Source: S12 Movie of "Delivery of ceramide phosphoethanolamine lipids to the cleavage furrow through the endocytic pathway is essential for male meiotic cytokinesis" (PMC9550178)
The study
The authors examine ceramide phosphoethanolamine (CPE), the Drosophila structural analog of sphingomyelin, in male germ cells, using mutants, lipid analysis, live imaging and electron microscopy, and ask what it does in meiotic cell division.

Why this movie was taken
To follow CPE and one class of endosome together in living spermatocytes around meiosis I. Cells were released from dissected testes of young adult males expressing EYFP-Rab11 from its own promoter (green; Rab11 is used as a recycling endosome marker). They were incubated with recombinant PlyA2-mCherry (red/orange), a mushroom-derived protein that binds CPE, then washed and filmed by spinning disk confocal. No mutation is mentioned. Single panel, two colours merged, in what looks like a 3D rendering box. The methods give z stacks of about 80 slices, 0.5 µm apart, every 2 min; the printed clock runs from 0 to about 1 h 54 min. The scale bar appears to read 7 µm (small print).

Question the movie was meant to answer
Where are the Rab11 and CPE probe signals in these cells, how far do they overlap, and does their distribution change over time?

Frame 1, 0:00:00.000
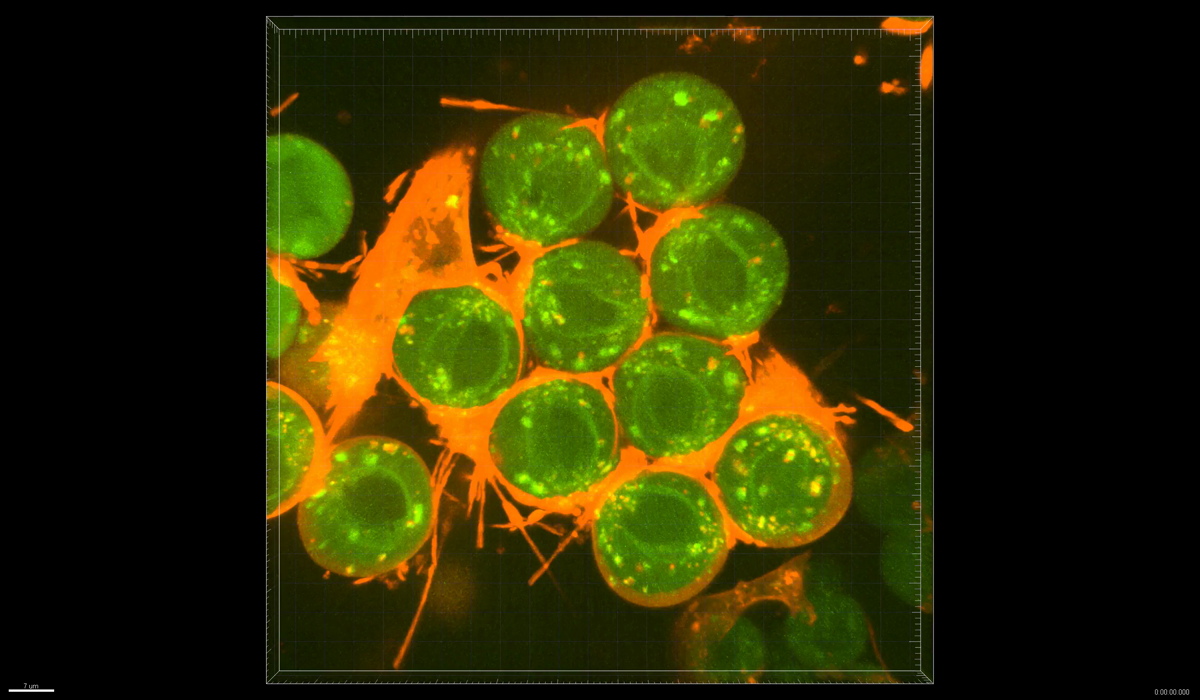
These are primary spermatocytes, large germ cells about 20 µm across that grow and divide together as a cyst. In the testis, two somatic cyst cells wrap each group. At meiosis I, each spermatocyte builds a spindle ensheathed by internal membranes, then must add surface membrane as it cleaves. In fly spermatocytes, Rab11 is needed for this cleavage [PMC8870657] and Rab11 organelles gather at the cell equator [PMC4006750], probably supplying membrane from recycling or secretory routes. PlyA2-mCherry was supplied from outside, so it should bind CPE exposed on the outer leaflet and reach the interior mainly by endocytosis. The movie can therefore test whether CPE-bearing membrane enters the Rab11 route and where it goes during division.

No cell is cleaving yet: the spermatocytes are round and unfurrowed. Rab11 marks many cytoplasmic puncta, plus fainter arcs that bow around a darker central region, oval in most cells and still round in the isolated one. These arcs probably follow the nuclear envelope and the ER layers known to wrap the spindle in these cells [PMC6713755], which would fit cells just entering meiosis I, though no chromosome or tubulin marker confirms the stage. The probe is strongest on the sheets and spiky processes between the germ cells, probably remnants of cyst cells, and faintly rims some germ cells. Inside the spermatocytes it labels fewer puncta, some overlapping Rab11, especially in two neighbours at the cluster's edge. Many Rab11 puncta show little probe, so overlap is partial and varies between cells.

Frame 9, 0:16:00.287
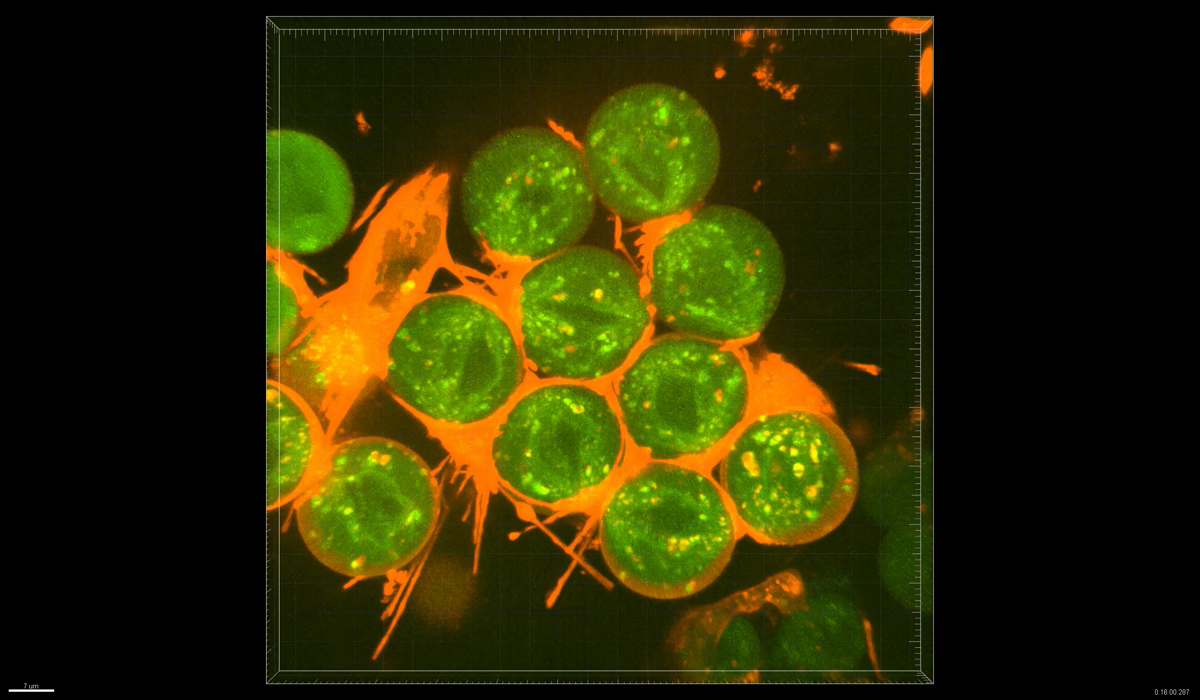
The spermatocytes are building meiotic spindles at slightly different stages, and none has begun to cleave. In several, the region that excludes Rab11 has narrowed to a lens or slit bounded by fine arcs. This strengthens the earlier reading that the arcs are membranes around the spindle. In the isolated spermatocyte, the round, nucleus-like area shrinks within minutes to a smaller, angular core enclosed by buckled arcs. That would suit early spindle entry, when the fly spermatocyte nuclear envelope is known to open only near the poles and persist along its sides [PMC5957430].

In the central spermatocyte, Rab11 puncta and streaks fan out most clearly from one side. They are probably lined up along astral microtubules, since endosomes in other dividing cells travel on microtubules toward spindle poles, but tubulin is not labelled here.

Larger bodies bearing the CPE probe, with varying Rab11, become more prominent in the edge cell that already had the most overlap and in the lowest cell, and a few appear in the central cell. Continued uptake, endosome fusion or clustering could each explain this. Many small Rab11 puncta still lack obvious probe, so overlap remains partial.

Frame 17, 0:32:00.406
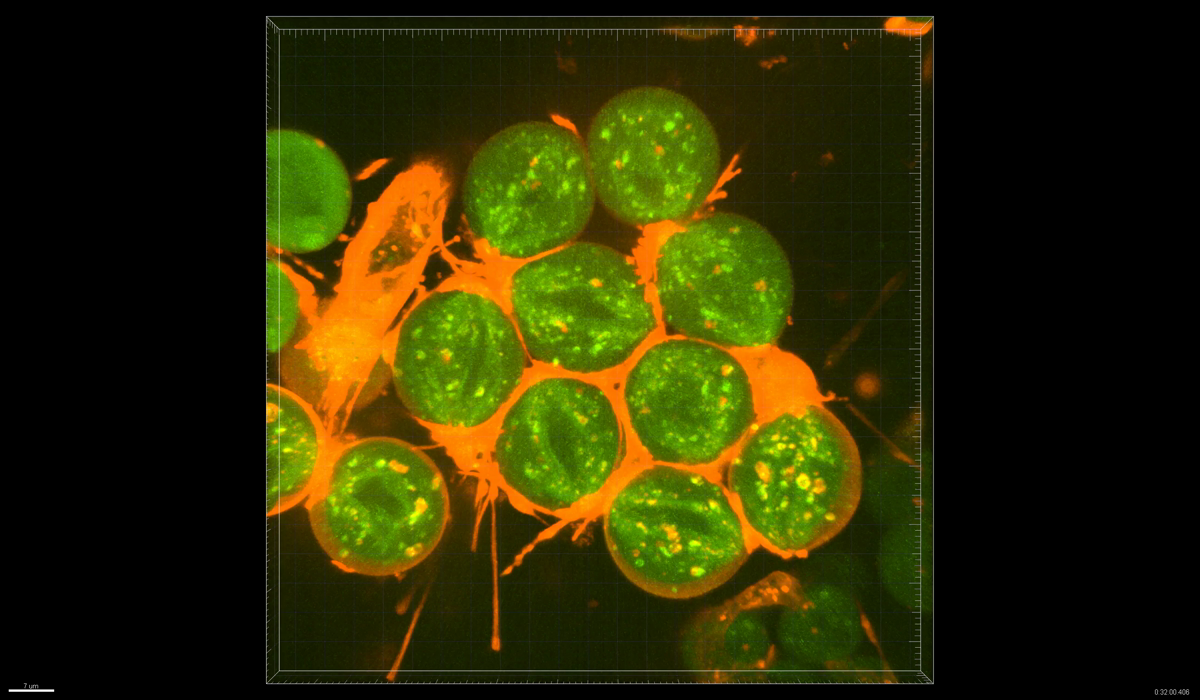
The spermatocytes are still in the spindle stage, and none has furrowed after 32 minutes. That fits fly meiosis I, which other live imaging puts at about an hour [PMC5957430], though chromosomes are not marked here. The central, lowest and right-edge spermatocytes have begun to lengthen slightly. In the central one this follows the spindle axis, and its Rab11 puncta and streaks converge toward both ends of the dark lens, where the earlier fan was clear mainly on one side. This bipolar pattern fits endosomes gathering along microtubules toward two spindle poles. Its left-hand neighbour now has long arcs flanking a narrow slit, as does the lowest cell, and the isolated cell has a clearer oval enclosed by arcs; spindle assembly or cell rotation could explain these.

Probe-rich, irregular bodies with some Rab11 sit beside the spindle in the isolated cell and its counterparts at the cluster's edge. These bodies stay outside the spindle region. Smaller Rab11 puncta still mostly lack visible probe, so CPE-bearing membrane seems to occupy only part of the Rab11 pool.

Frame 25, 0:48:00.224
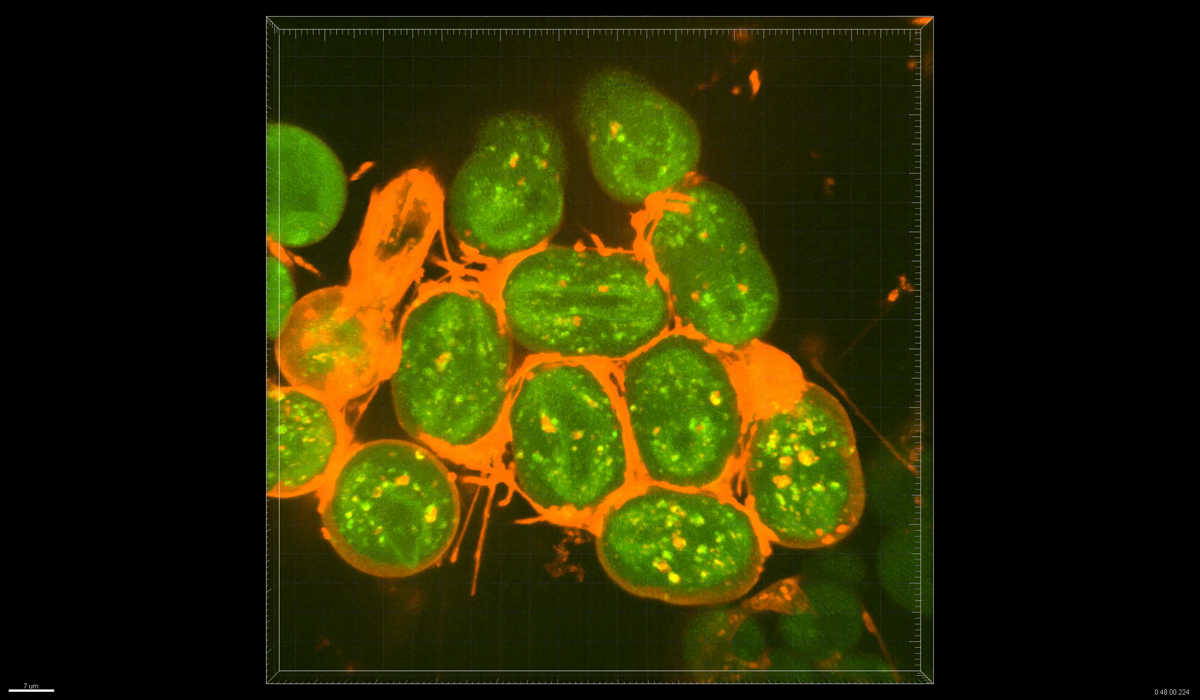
Most of the clustered spermatocytes have moved from the compact spindle stage into elongation, probably anaphase, and cleavage is beginning. They start to stretch within about six minutes of one another, between roughly 0:40 and 0:46, as expected of sister cells of one cyst, which progress through meiosis almost together [PMC5957430]. The isolated spermatocyte stays round and lags.

The central cell lengthens along its established spindle axis, and its lens opens into long, nearly parallel bands. These are probably spindle-envelope membranes drawn out as the spindle elongates. Its upper-right neighbour already has a shallow waist, as do the uppermost cells, suggesting early furrow ingression.

Rab11 puncta as a whole spread along the spindle flanks and beneath the cortex, with no clear band at the waists. The large probe-rich bodies behave differently in some cells. In the lowest cell they line up across the middle of the spindle before any furrow, and the left cell's main body lies at mid-cell too: the middle fifth of these cells' length holds about 60–80% of internal probe-spot signal in a quarter of the area. CPE-bearing bodies can therefore reach the future division plane before the furrow deepens, perhaps along spindle microtubules or because the spindle leaves room for them there.

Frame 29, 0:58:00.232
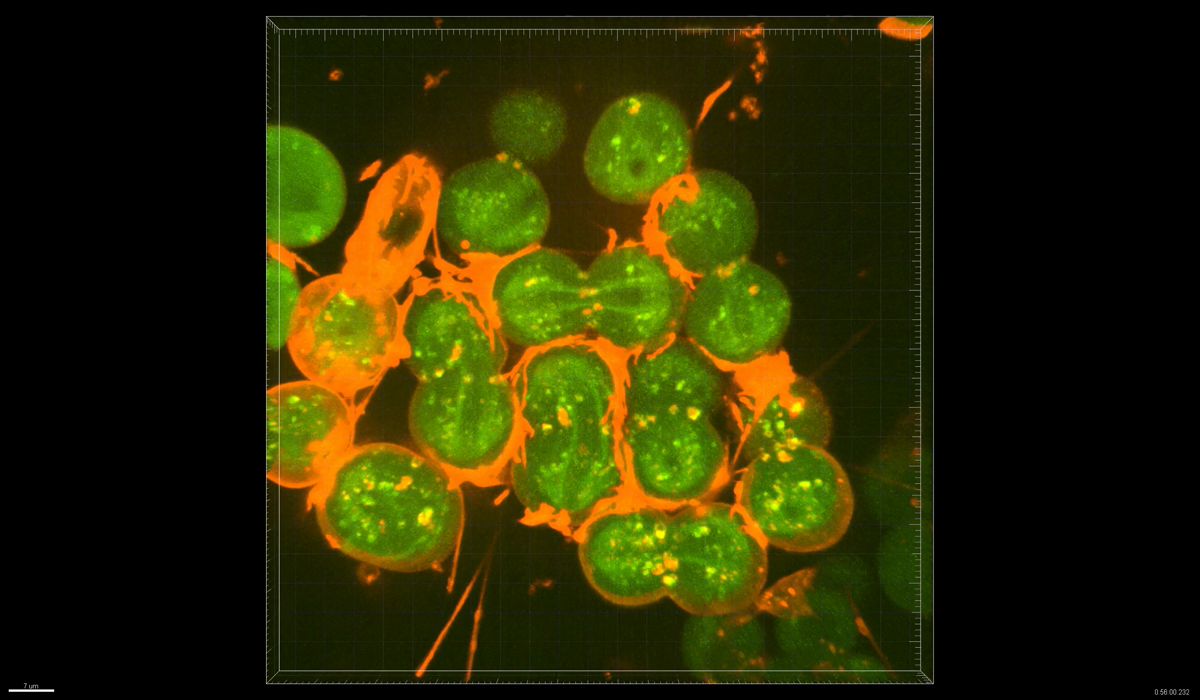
The spermatocytes are now cleaving, and membrane bodies carrying the CPE probe, many with Rab11, occupy the division plane in cell after cell by about 0:56. The upper-right neighbour, among the first to show a waist, has become two rounded daughters. The central cell follows, its furrow going from a slight notch to a deep cleft within about six minutes. Its spindle-flanking bands pinch together at the middle, as expected if the closing furrow gathers the spindle midzone and its membranes.

In the central cell, probe-bearing bodies shift to the furrow tips and midzone: the share of its internal probe-spot signal in the middle fifth of the cell rises from about a third to two-thirds. In the lowest cell, the bodies that already lay across the plane stay there as the furrow cuts in, and others mark the junctions between the most separated daughters. Transport along midzone microtubules to supply membrane could explain the gain in the central cell, but so could sweeping of cytoplasm by the constricting furrow; fusion with the surface is not resolved. Rab11 puncta as a whole show no such shift, so recruitment involves the probe-bearing subset. The lower-middle cell is elongated but barely furrowed, and the isolated cell is still uncleaved.

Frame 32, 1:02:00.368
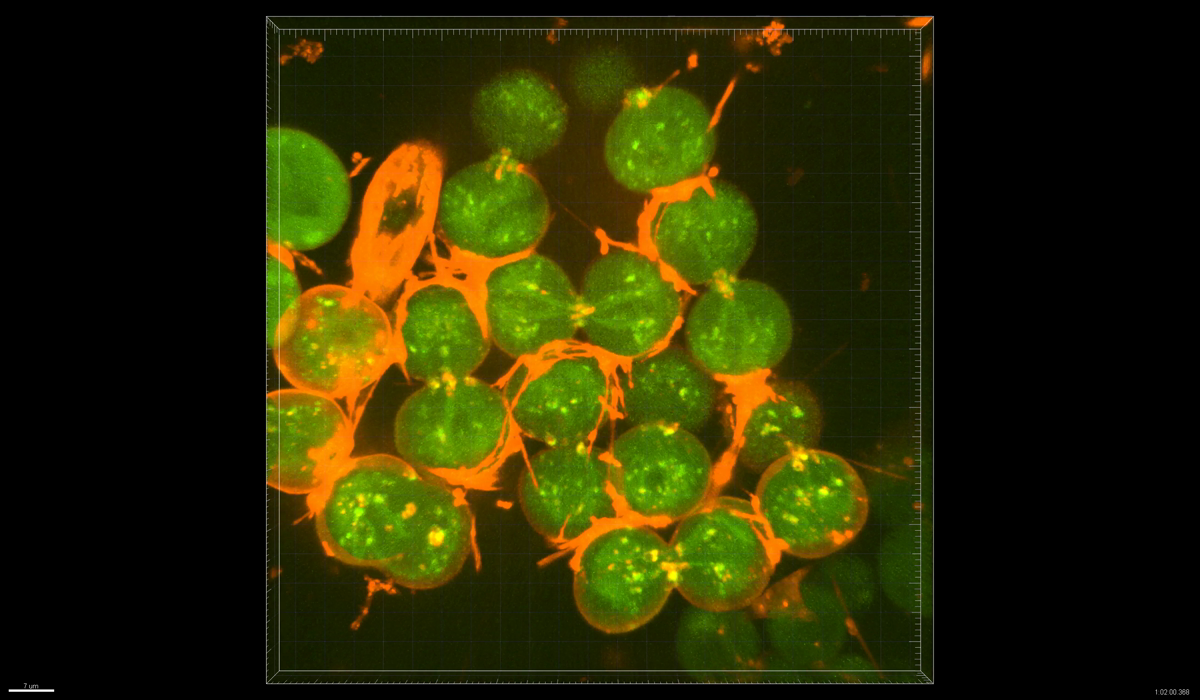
The spermatocytes are finishing furrow ingression, and membrane bodies carrying both Rab11 and CPE probe are packing into the narrow necks between daughters. The lower-middle cell splits from an elongated, barely furrowed shape into two rounded daughters within about four minutes. Its probe-bearing bodies already lay in a row across the future waist before the furrow deepened, then flanked the closing neck; its right-hand neighbour shows the same order. Sweeping by the furrow therefore cannot be what first placed them, though it could still compact them. Earlier delivery along astral or midzone microtubules, or parking beside the spindle middle, would each fit.

In the central cell, the spindle-flanking bands now taper into two cones meeting at a tight double-positive cluster, and the lowest pair has a similar cluster. These necks may become ring canals, since fly germ cells are known to keep cytoplasmic bridges; bridge opening and membrane fusion are not resolved.

The lower-left spermatocyte, the laggard, now elongates and gains a shallow waist, but its large bodies are not yet gathered there. Many probe-poor Rab11 puncta stay scattered in the daughters, so neck enrichment involves only part of the pool.

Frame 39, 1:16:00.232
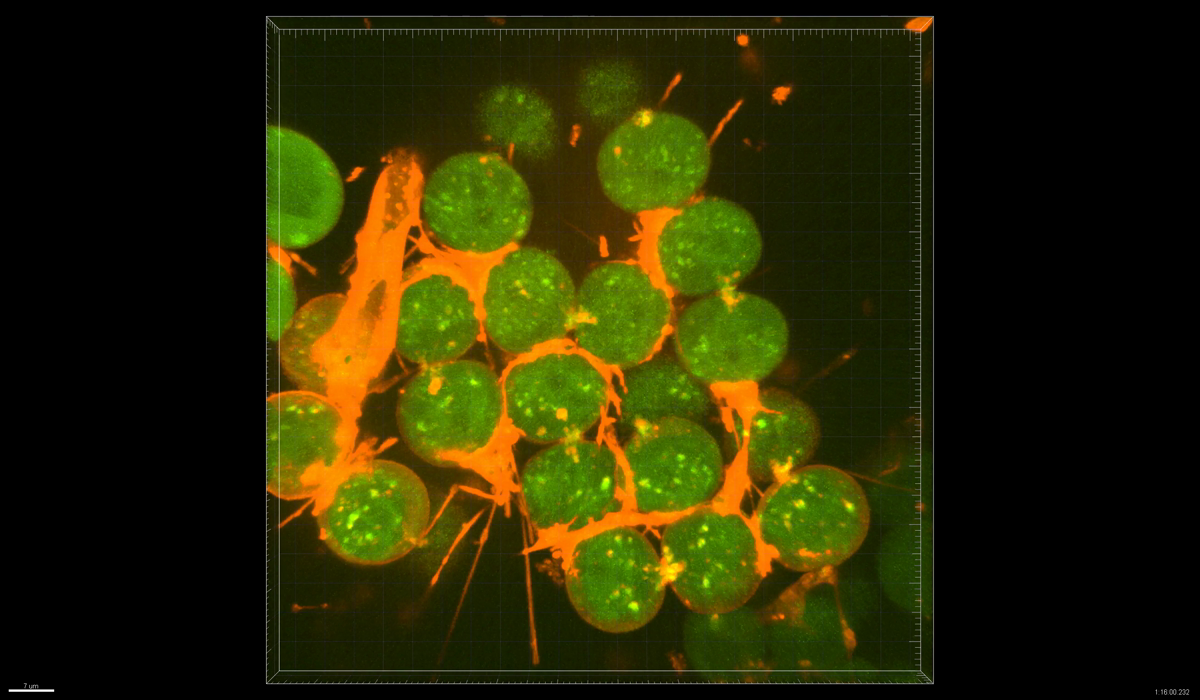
The spermatocytes have left cleavage, and their rounded daughters are taking apart the division machinery while membrane bodies positive for both Rab11 and CPE probe persist at the junctions. In the central pair, the cones of spindle-flanking membrane fade within about six minutes and Rab11 puncta spread through both daughters. This fits spindle disassembly and return to an interphase-like state before meiosis II, although nuclei are unmarked.

The central pair's junctional cluster outlasts those cones, and the lowest pair keeps one too. Such persistence suits stable ring canals, but open bridges are not resolved. In the left pair, a probe-rich body extends from the neck into the lower daughter, then lies apart from the junction. It may be membrane leaving or retrieved from the bridge, or passing through it.

The lower-left laggard cleaves within about four minutes, with double-positive bodies at its neck; one daughter then slips from view. Scattered, probe-poor Rab11 puncta remain, so overlap is still partial.

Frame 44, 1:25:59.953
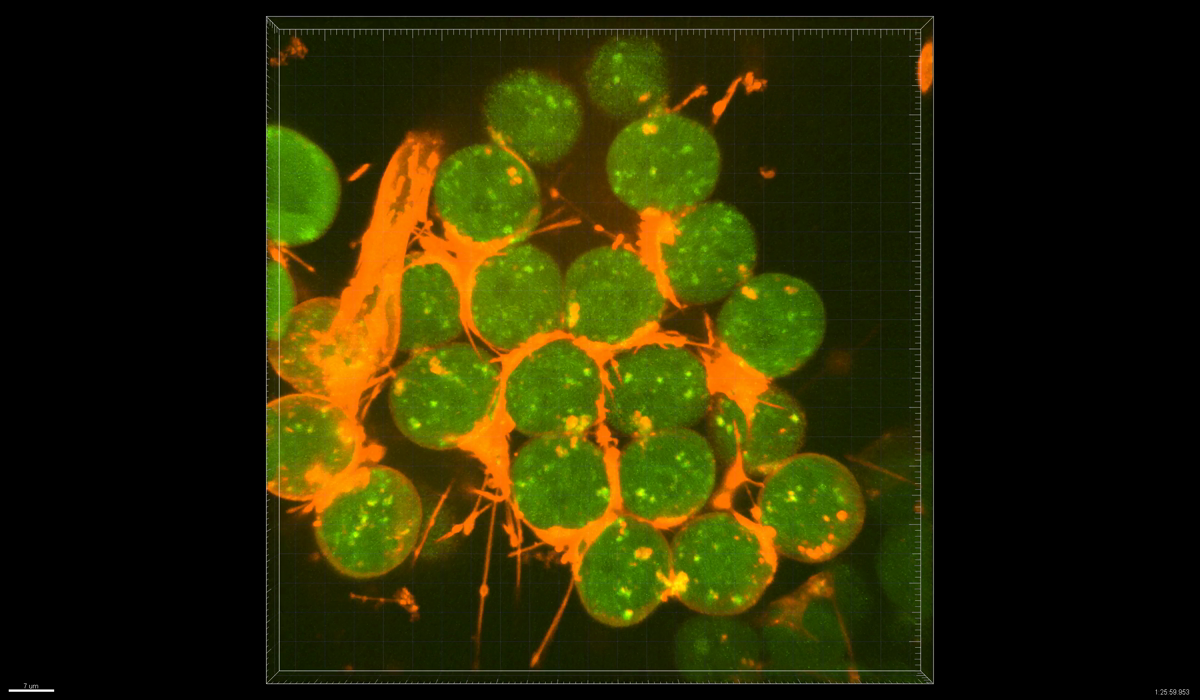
The daughters are past cleavage, and several pairs are now clearing the double-positive membrane from their necks. In the central pair, the irregular cluster straddling the junction condenses over about six minutes into one compact body, which ends up just inside one daughter. The upper-right pair's cluster loosens, leaving separate bodies in the daughters, and the two uppermost pairs show similar bodies just inside one daughter. Loss of midzone microtubules could release these endosomes, which might then fuse or regroup near centrosomes before meiosis II, though none of this is labelled.

The lowest pair and the two middle pairs still hold junctional clusters. Timing thus varies, with some early-cleaving pairs clearing first. This weakens my ring-canal reading: the clusters look like mobile endosomes, not fixed bridge components, while the bridges themselves remain unresolved.

The laggard's missing daughter reappears intermittently with a neck cluster, so its disappearance was a depth effect. Many Rab11 puncta still lack obvious probe, so overlap stays partial.

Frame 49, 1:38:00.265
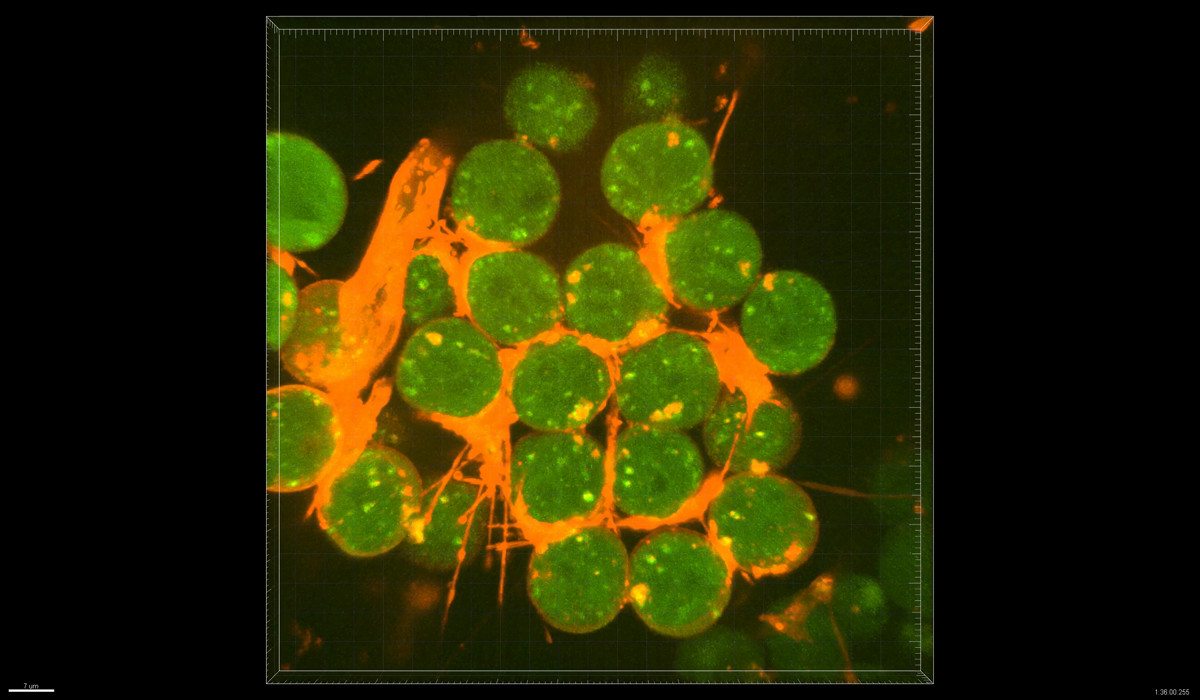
The daughters stay round and undivided while the later-clearing pairs resolve their neck clusters the way the central pair did: probe-bearing membrane condenses and comes to rest beside the junction, inside one or both daughters.

The lowest pair shows the sequence best. Its straddling cluster separates into two bodies, one on each side of the neck, and both remain for about six minutes. Only at the end of the interval is the left-hand daughter's body missing, at a single time point. Rotation out of view or dispersal could explain that, so it is not evidence of transfer through a ring canal. In both middle pairs, loose clusters gather into larger bodies inside the upper daughters, probably by endosomes tethering or fusing as midzone microtubules disappear. This supports mobile endosomes over fixed bridge components.

The bodies are also changing in composition. Rab11 is weaker relative to the probe in those of the lowest and right-hand middle pairs than in the neck clusters during cleavage, while cytoplasmic Rab11 has barely dimmed. Loss of Rab11 from maturing endosomes, or added probe, could each explain this.

The laggard pair, last to cleave, still holds double-positive membrane at its junction, consistent with clearance following time since cleavage. No spindle arcs return, so meiosis II is not yet evident. Small probe-poor Rab11 puncta remain scattered.

